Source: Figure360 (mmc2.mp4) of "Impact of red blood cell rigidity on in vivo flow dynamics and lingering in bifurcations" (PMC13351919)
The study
The authors inject labelled donor red blood cells (RBCs) into anaesthetised hamsters carrying a dorsal skinfold chamber and film them by epifluorescence in the microvessels of the striated skin muscle. Some donor RBCs are untreated (healthy); others are stiffened with diamide (5, 10 or 20 mM; the dose used here is not stated). Individual cells are tracked through vessel branch points.

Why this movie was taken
It is a presentation clip comparing the two cell types at a bifurcation, so it may contain edited, zoomed or repeated footage. Plasma carries FITC-dextran and makes the vessels bright (grey here). Healthy RBCs were stained with CellTracker Deep Red, rigid RBCs with PKH26. Labelled cells appear as red and green spots over the vessels; the paper draws healthy cells in red elsewhere, so green is probably rigid, but no label in the frames confirms this. A bifurcation has a mother branch, an apex and daughter branches. Frame interval, playback speed and scale are not given.

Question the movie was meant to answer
How do healthy and rigid RBCs compare in their movement through a bifurcation?

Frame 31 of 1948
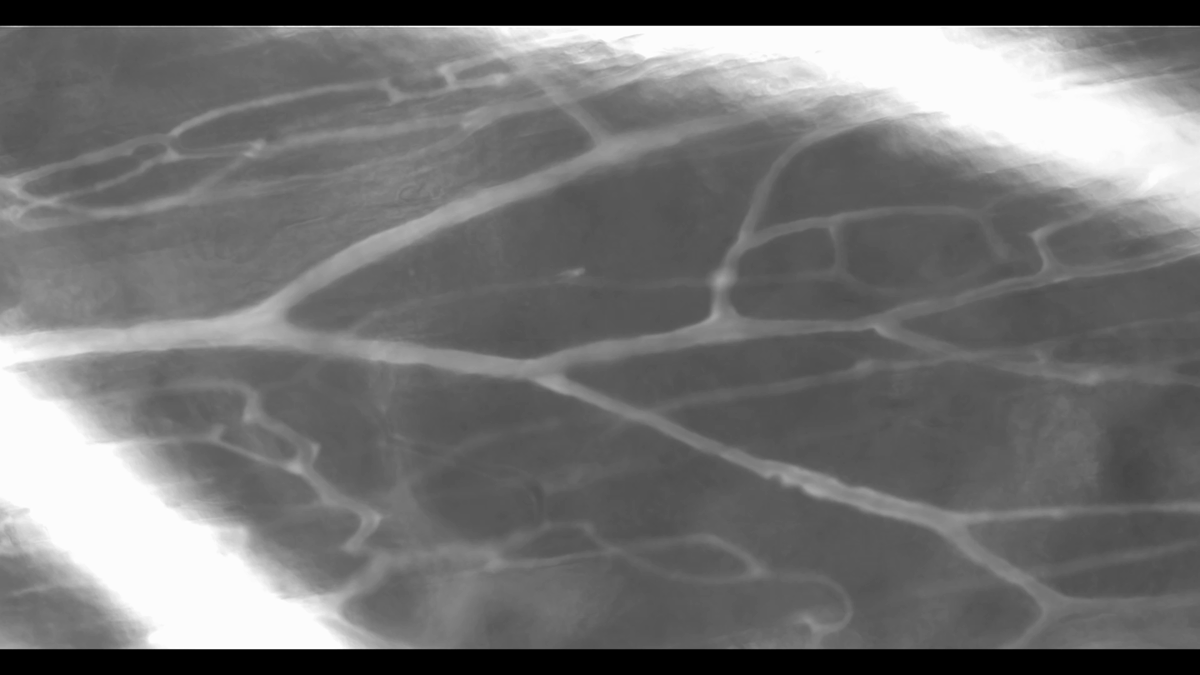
This is a living microvascular network in the hamster's skin muscle, where fine vessels branch and rejoin between muscle fibres to deliver oxygen. The FITC-dextran in the plasma outlines each lumen: a wider trunk splits repeatedly into thinner branches, some of which reconnect as loops. The two broad, saturated bands flanking the network are probably larger vessels that feed or drain it, but a still cannot show flow direction, so I cannot yet say which junctions divide flow and which merge it.

At a diverging bifurcation, each red cell enters one daughter branch, usually following the local flow. A cell arriving near the dividing streamline can be pressed against the apex, where flow is slowest, and linger there. A healthy cell can drape over the apex and slide off because its membrane and spectrin skeleton deform easily. Diamide crosslinks skeletal proteins and stiffens the cell, which could change its path, speed or time at the apex. The experiment tests this with both cell types in the same vessels.

For now, plasma fills the network continuously and the dextran stays largely within the vessels, so their walls appear mostly intact to it. No labelled donor cell is distinguishable yet, and the hamster's own red cells are unlabelled, so the frame gives only the vascular map.

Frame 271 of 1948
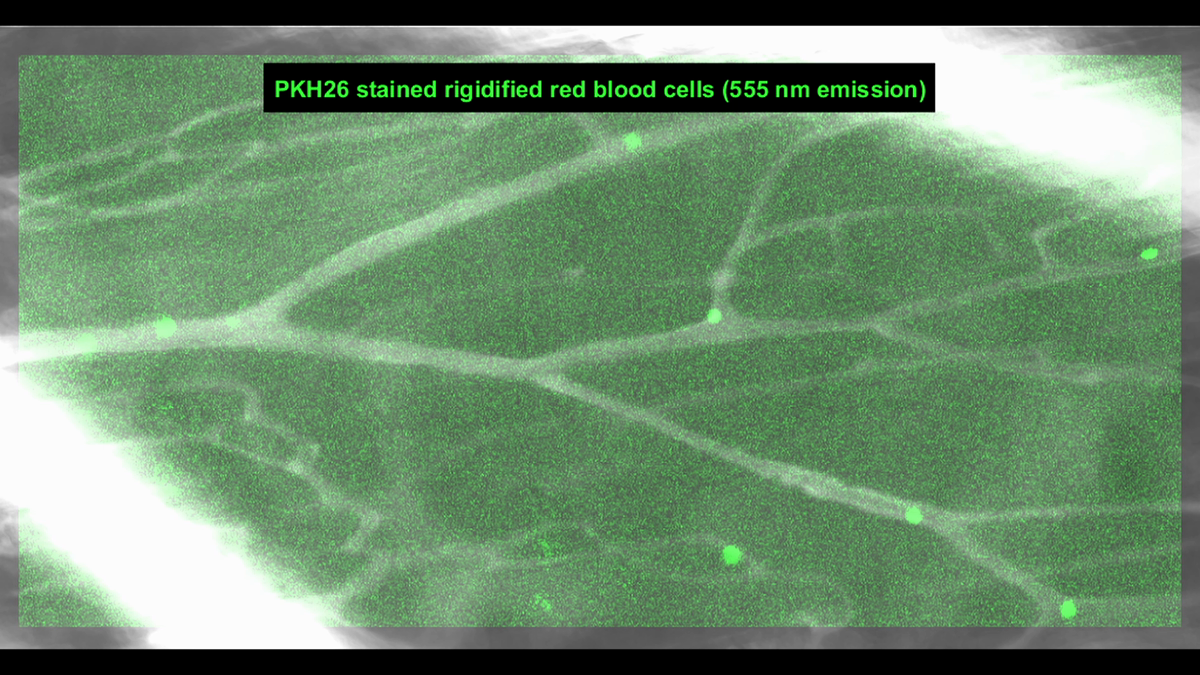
Blood is carrying both donor populations through the same network, and the captions now confirm that CellTracker Deep Red marks healthy cells and PKH26 marks rigidified ones. The populations are presented in succession, so this is not yet a side-by-side comparison.

The plasma view corrects my first note: dextran is broken into beads along the narrow vessels rather than filling them continuously. The unlabelled gaps are probably the hamster's own red cells travelling in file, and the earlier smooth filling probably came from averaging over time.

Healthy cells occupy trunks and fine side branches, including a cross-connecting capillary. Rigid cells are fewer but can be followed: they leave the trunk at the first fork for either arm, and one continues to the second fork and on to the ascending branch. The trunk therefore feeds these branches, and its forks divide flow. Stiffening has not stopped transport, but rigid cells do slow at junctions. One drops to about a third of its speed where the second fork divides, then picks up again in the lower daughter. Their rounder, larger spots may reflect dye brightness rather than cell shape.

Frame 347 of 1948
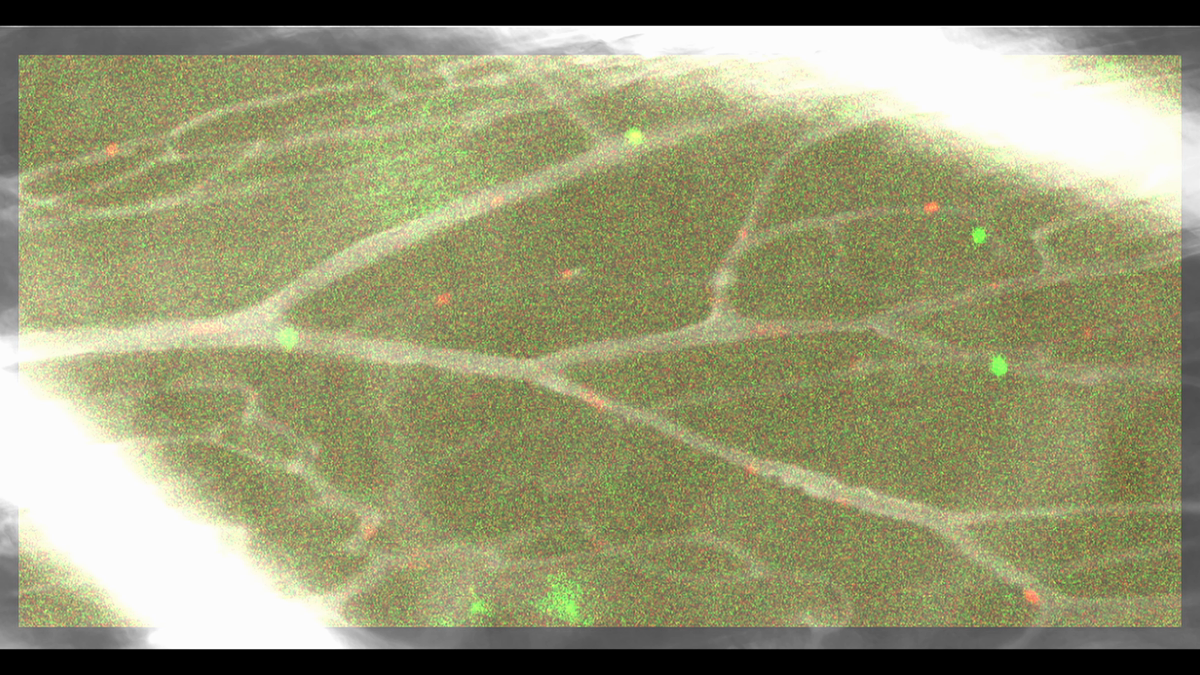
Both populations, now shown together, leave the trunk by the same branches, so the successive forks that the rigid cells marked out divide flow for healthy cells too. One rigid cell passes the second fork, continues past the ascending branch's mouth, then enters one daughter of the next split. Another climbs the ascending branch and turns into its narrower side capillary. Other rigid cells take the opposite arm at the first fork, so stiffness does not confine them to one route.

In that capillary, a healthy cell initially follows the rigid one closely, then falls behind while slowing near a cross-connection. Flow division or brief lingering could explain this; one pair cannot separate these from an effect of rigidity. No rigid cell followed here clearly lodges at an apex.

In a separate capillary, a rigid cell travels the opposite way, slowing toward the flanking vessel. This is probably a draining path.

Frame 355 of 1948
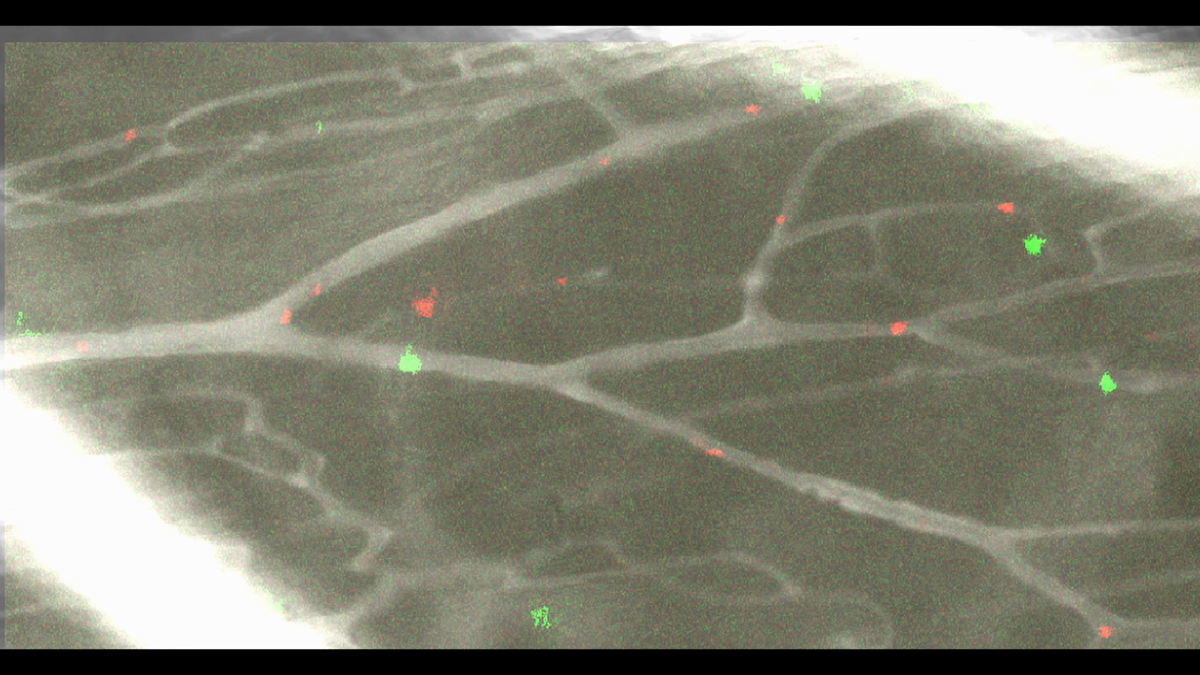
Blood flow carries both populations onward, but the feeding arterial branches move cells faster than the side capillary. Allowing for the slight zoom, a rigid cell leaves the first fork and travels about halfway to the second, while a healthy cell beyond that fork advances a similar distance. Rigid cells are therefore not uniformly slowed.

In the outer arm of the first fork, a rigid cell pulls ahead of a healthy one close behind it. In the side capillary the opposite happens: the rigid leader barely advances, and the healthy cell that had fallen behind regains ground. Resistance from stiffness is possible there, but local plasma flow or a turn out of the focal plane would also slow it.

At the first fork, one of two healthy cells enters the outer arm while the other sits near the apex, perhaps briefly lingering. All labelled cells then hold position together, so this is probably paused playback and cannot measure residence time.

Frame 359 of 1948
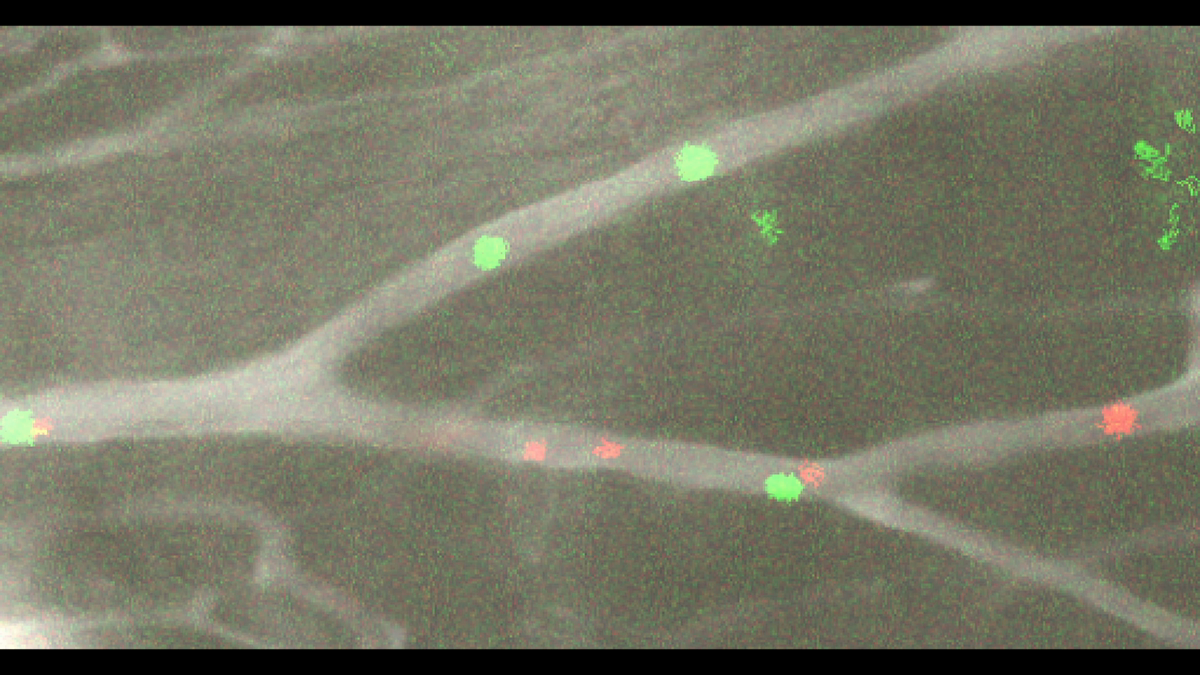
Both arms of the first fork carry rigid cells, while healthy cells are seen mainly in the inner arm toward the second fork, so stiffness still does not dictate one route. Two rigid cells are spaced along the outer arm, and another reaches the second fork beside a healthy cell. The rigid cell lies nearer the wall on the lower daughter's side, while the healthy one is closer to midstream. If each follows its local streamline, the rigid cell will probably enter the lower daughter and the healthy one could go either way, but neither has chosen yet.

The first apex is empty, but this does not tell how long the healthy cell seen there stayed. The zoom dissolves into another stretch of the recording: for a moment two sets of cells overlap, and the rigid cells now in the outer arm had no counterparts close enough upstream to have reached it. Speeds therefore cannot be compared across the zoom. The ragged PKH26 patches outside the sharp lumens are probably out-of-focus cells or noise, rather than evidence of escaped cells.

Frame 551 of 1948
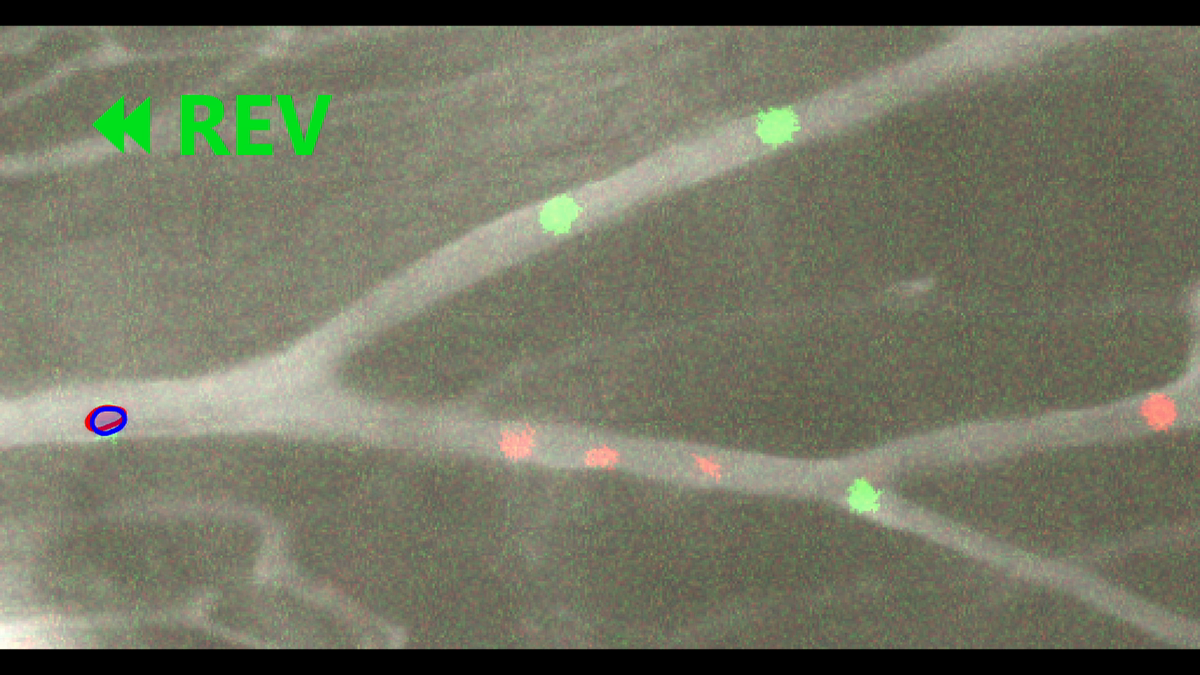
A healthy and a rigid cell enter the trunk almost side by side, but the first fork separates them. Both take the inner arm, then the upper daughter of the second fork, so they share a route but not a timetable. This one passage is shown twice and then rewound, so the backward motion is not reversed flow.

The healthy cell stands upright against the apex and barely advances while the rigid cell, nearer midstream, slips past. It then peels off along the inner-arm wall at only about half the rigid cell's speed. The gap keeps widening until the healthy cell is well down the arm, then stays roughly constant. This is the clearest sign of lingering so far. A flexible membrane could drape against the wall in the slow flow there, but the rigid cell's start nearer midstream could also explain its lead.

Other cells show that some slowing is shared. A rigid cell bound for the outer arm slows by nearly half at the fork, then regains speed. A healthy cell behind it also slows by about half and turns upright on the apex, but then slides, stretched, along the outer arm's wall and stays slow. The earlier rigid cell at the second fork enters the lower daughter, as I predicted.

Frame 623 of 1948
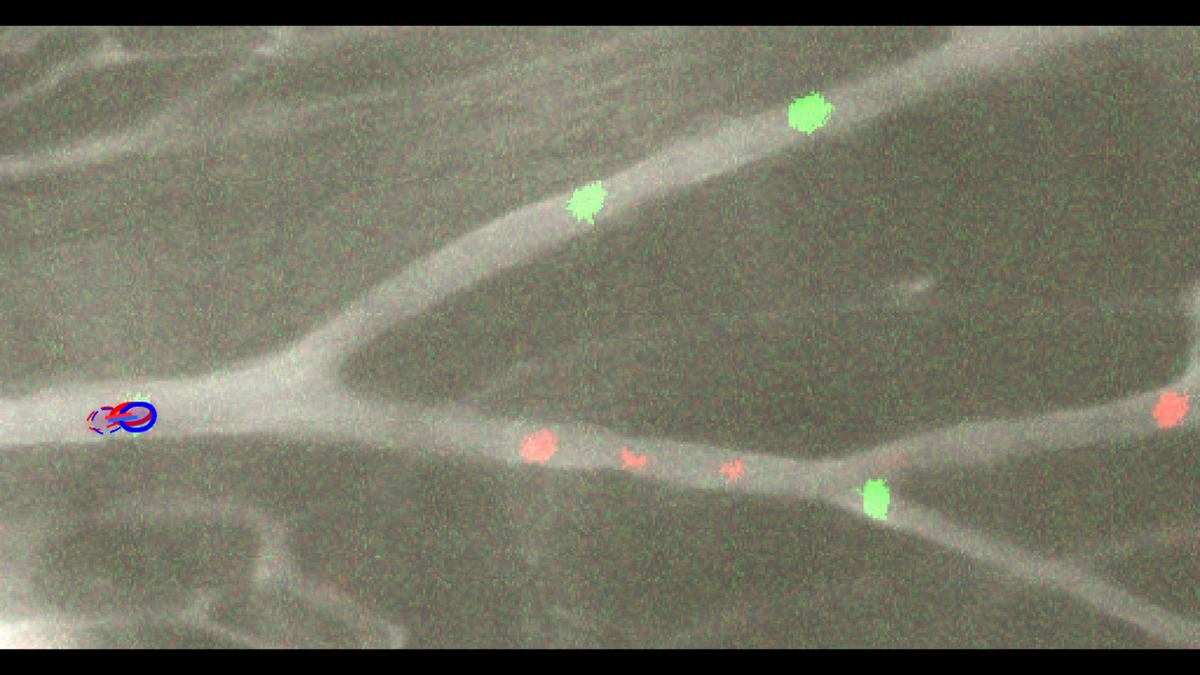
Flow is carrying the tracked healthy and rigid cells down the mother branch toward the first fork, this time as an annotated, apparently slowed replay. The caption says they are exiting, but both are still well upstream of the apex. They travel together from nearly overlapping positions, and one outline is edging slightly ahead. If that is the rigid cell, as the earlier pass suggests, a small lead begins before the fork. It could come from a different streamline as much as from stiffness, so the apex may widen the gap rather than create it.

Around them, vessel and position seem to set the pace more than cell type. The rigid cells in the outer arm cover about the same distance as the tracked pair, and healthy cells in the inner arm cover similar or somewhat shorter distances. At the second split, the rigid cell entering the lower daughter and a healthy cell in the upper daughter both move less than half as far, probably because flow has been divided again.

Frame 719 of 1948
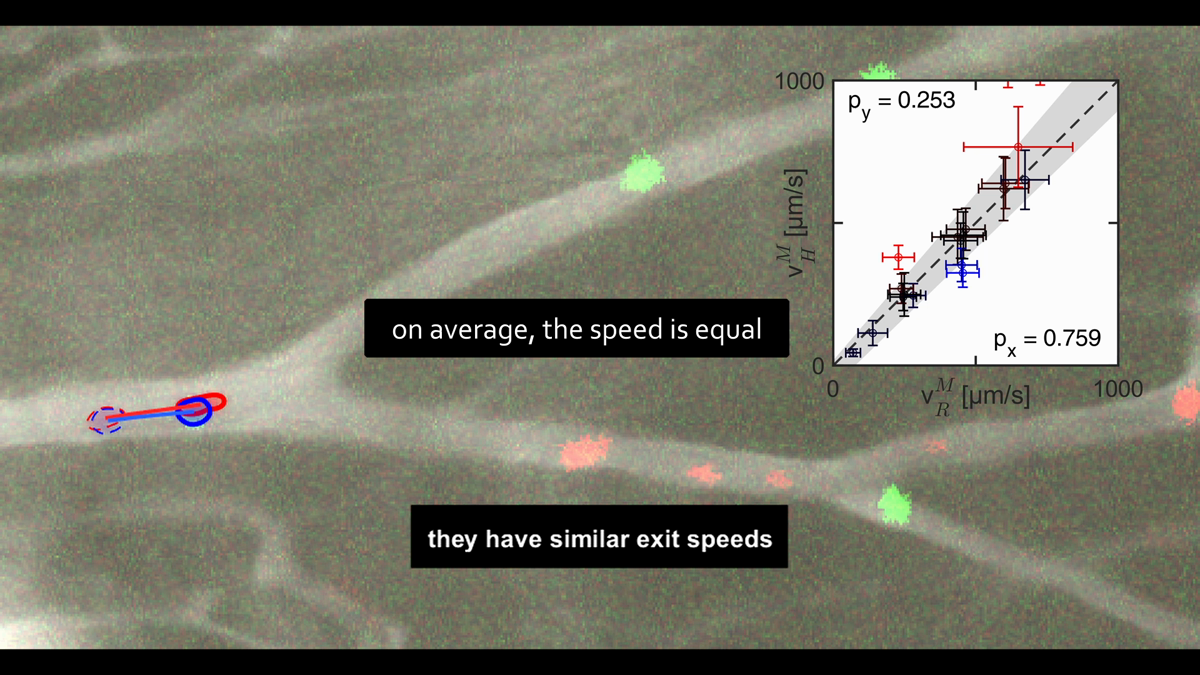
Flow carries the tracked pair along the mother branch at nearly the same pace, so stiffening makes little difference before the fork. If the outlines follow the paper's colours, the rigid cell's slight early lead has gone: the healthy cell's leading edge is now just ahead. This weakens my suggestion that the apex widens an existing gap; the later separation probably arises at or beyond it. The healthy cell's outline is drawn out along the flow while the rigid one stays round, consistent with easier deformation, though motion blur could contribute. The healthy cell also travels slightly nearer the outer-arm side, perhaps closer to the dividing streamline that leads to the apex.

The cells then hold still because playback pauses for pooled data. "Exit" evidently means leaving the mother branch. Mean speeds there range more than tenfold, yet most pairs lie near equality, with outliers on both sides, so local flow dominates. The p values (0.253, 0.759) show no detected difference, which is weaker than proof of equality and says nothing yet about lingering.

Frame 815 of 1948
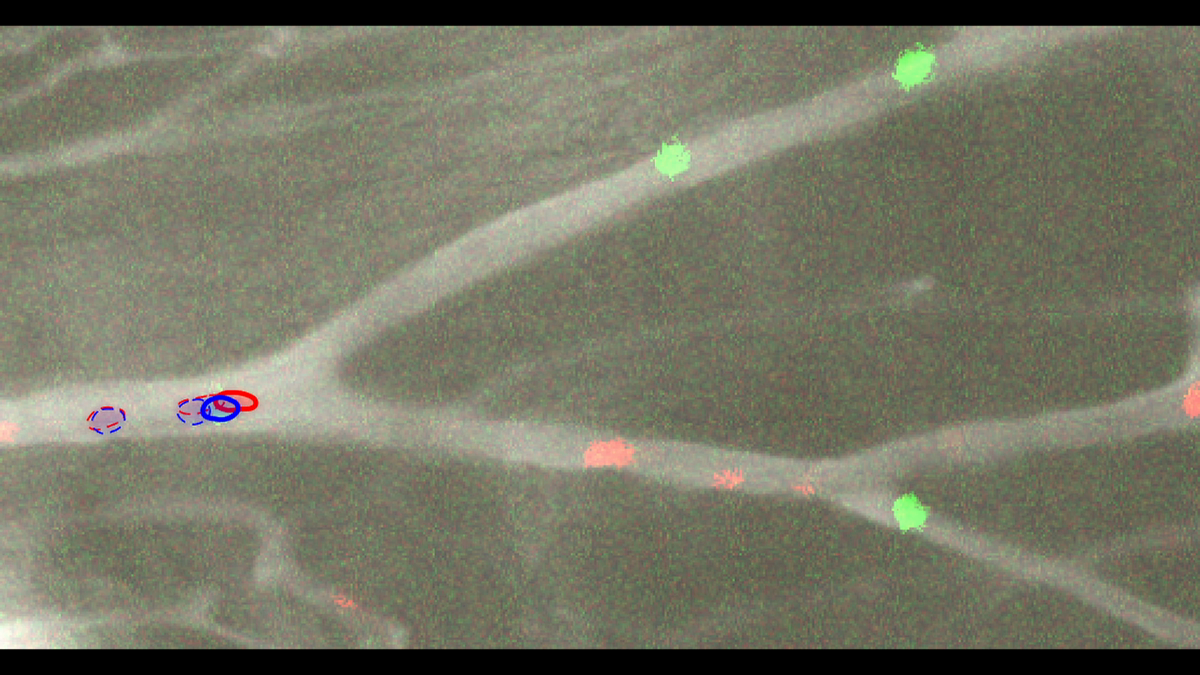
The tracked pair has resumed its approach to the first fork, and flow still carries both cells at nearly the same pace, with neither yet at the apex. If the outlines follow the paper's colours, the healthy cell keeps its slim lead, perhaps slightly larger, so nothing upstream explains why it later falls behind. It also stays slightly nearer the outer-arm side, while the rigid cell is close to midstream. This strengthens the idea that the healthy cell will meet the slow flow near the apex.

The rigid cell's outline is now oval too, which weakens my contrast between a stretched healthy cell and a round rigid one; partial deformation, tilt or blur could each explain it.

Elsewhere, vessel still sets pace: rigid cells in the outer arm advance slightly farther than the pair, healthy cells in the inner arm about as far or a little less, and the rigid cell in the lower daughter clearly less.

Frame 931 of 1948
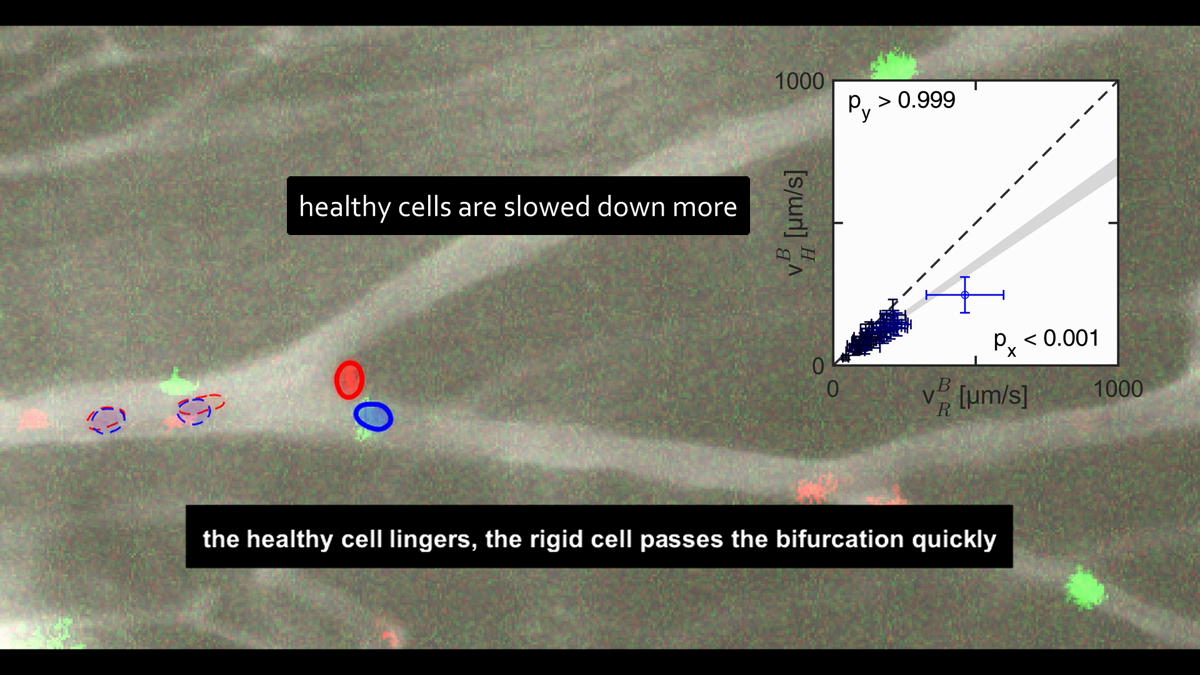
The healthy cell has run onto the apex of the first fork and nearly stalled, while the rigid cell slips past into the inner arm. The caption matches these outlines, so the identities I assumed hold. The rigid cell first draws level, then leads. Step by step, the healthy cell's advance falls to roughly a tenth of its approach pace, whereas the rigid cell's never drops below about 60%. Rigid cells in the outer arm and lower daughter do not slow, so the change is local.

The healthy cell's outline turns to lie across the approaching flow, probably pressed against the apex wall where opposing pulls from the two arms nearly balance. In a microfluidic fork, lingering cells likewise arrive near the centreline and fold around the apex [PMC11480766], so its path nearer the dividing streamline may also have carried it there.

Pooled pairs fall mostly below equality: healthy cells pass bifurcations at roughly 70% of rigid speed. The p values (<0.001, >0.999) look like opposed one-sided tests. Deformability thus seems to matter at the apex, though stiffness could act partly by shifting lateral position. Playback then pauses, so lingering time remains unmeasured.

